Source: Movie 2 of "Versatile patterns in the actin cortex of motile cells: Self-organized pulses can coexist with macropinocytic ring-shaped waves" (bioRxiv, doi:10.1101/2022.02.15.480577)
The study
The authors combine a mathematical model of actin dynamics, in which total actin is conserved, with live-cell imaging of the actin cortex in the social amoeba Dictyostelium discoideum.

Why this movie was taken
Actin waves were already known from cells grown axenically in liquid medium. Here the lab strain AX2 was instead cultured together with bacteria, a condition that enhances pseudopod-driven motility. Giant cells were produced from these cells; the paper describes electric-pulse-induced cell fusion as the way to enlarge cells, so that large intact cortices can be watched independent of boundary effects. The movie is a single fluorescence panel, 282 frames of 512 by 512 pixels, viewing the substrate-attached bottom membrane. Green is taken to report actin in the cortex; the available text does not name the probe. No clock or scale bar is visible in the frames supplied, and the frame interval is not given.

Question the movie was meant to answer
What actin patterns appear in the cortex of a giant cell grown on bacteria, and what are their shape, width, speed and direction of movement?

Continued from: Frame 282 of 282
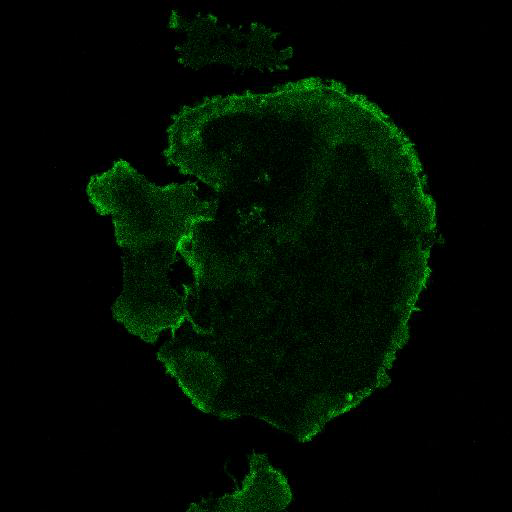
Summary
The giant cell's ventral cortex behaves like an excitable actin sheet. Branched assembly, probably driven from Ras/PIP3 patches as in other basal waves (PMC5154761), starts locally, spreads, and is later cleared by delayed inhibition or turnover. Times are frame numbers, as no interval is given.

Broad actin zones advanced into faint cortex and hollowed (1–44), then joined without annihilating (about 65). Thin waves detached from broad zones and crossed near-black cores, with faint cortex following (62–126, 132–162). An inner patch then entered recovered cortex and became a ring (162–176) and a belt of nearly constant width (185–196). Its core merged with the lower one (218). Another thin wave left the margin, crossed the large core and died (216–277), helped by a short second band (254–268). New zones were growing inward from the margin at the end (277–282).

Margins usually pushed out where actin zones arrived and drew in where actin was lost. The ventral signal of the whole field rose and fell by roughly a third, but this includes neighbours and misses actin elsewhere in the cell, so competition for a shared pool remains an inference.

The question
The movie answers most of this in relative terms. Two patterns coexist. Broad patches expand into faint cortex and toward the margin, hollowing into rings, belts or horseshoes (1, 44, 176–218). Thin, straight or curved bands, often free-ended and roughly one-third as wide as the belts, start at the margin or a belt's inner edge and travel into near-black cores (66–116, 132–158, 219–256). The thin waves moved about twice as fast as the broad fronts: roughly 1.7–3.2 against 0.8–1.6 image pixels per frame. Their fragments can keep moving, but they end near the opposite actin zone or thin out along the margin. The two larger crossings took about 60 frames. Absolute width and speed are not available without a scale bar and frame interval. Some boundaries between cells also remain uncertain, especially around 196–254.

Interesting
First, thin waves enter the darkest cortex, and a faint, even state follows, sometimes only after another dark spell of up to about ten frames (80–96, 216–230). Some cortex recovers without being crossed (66–100, 254–266). The wave may therefore mark the edge of recovering cortex rather than cause recovery; membrane returning to the substrate is another possibility. Imaging PIP3 or active Ras with interference reflection, and triggering activation optogenetically on both sides of a wave, would separate these.

Second, meeting broad zones form brief seams, merge and clear together (29, 65, 162–176, 218). Colliding activity may therefore synchronize. I am fairly confident of the merging, and fusing and splitting of waves is known (PMC2851664), but recent cell fusion could explain some seams. A membrane marker and mixed cells carrying two differently labelled probes would test this.

Third, puncta line clearing edges, some outlasting the surrounding actin (230–241). In wave-forming Dictyostelium, most such small actin clusters are clathrin-associated and endocytic (PMC3199247), but adhesions remain possible here; I am sure of their presence, not their identity. Co-imaging clathrin, a macropinocytic cup marker and an adhesion marker such as paxillin would distinguish these.

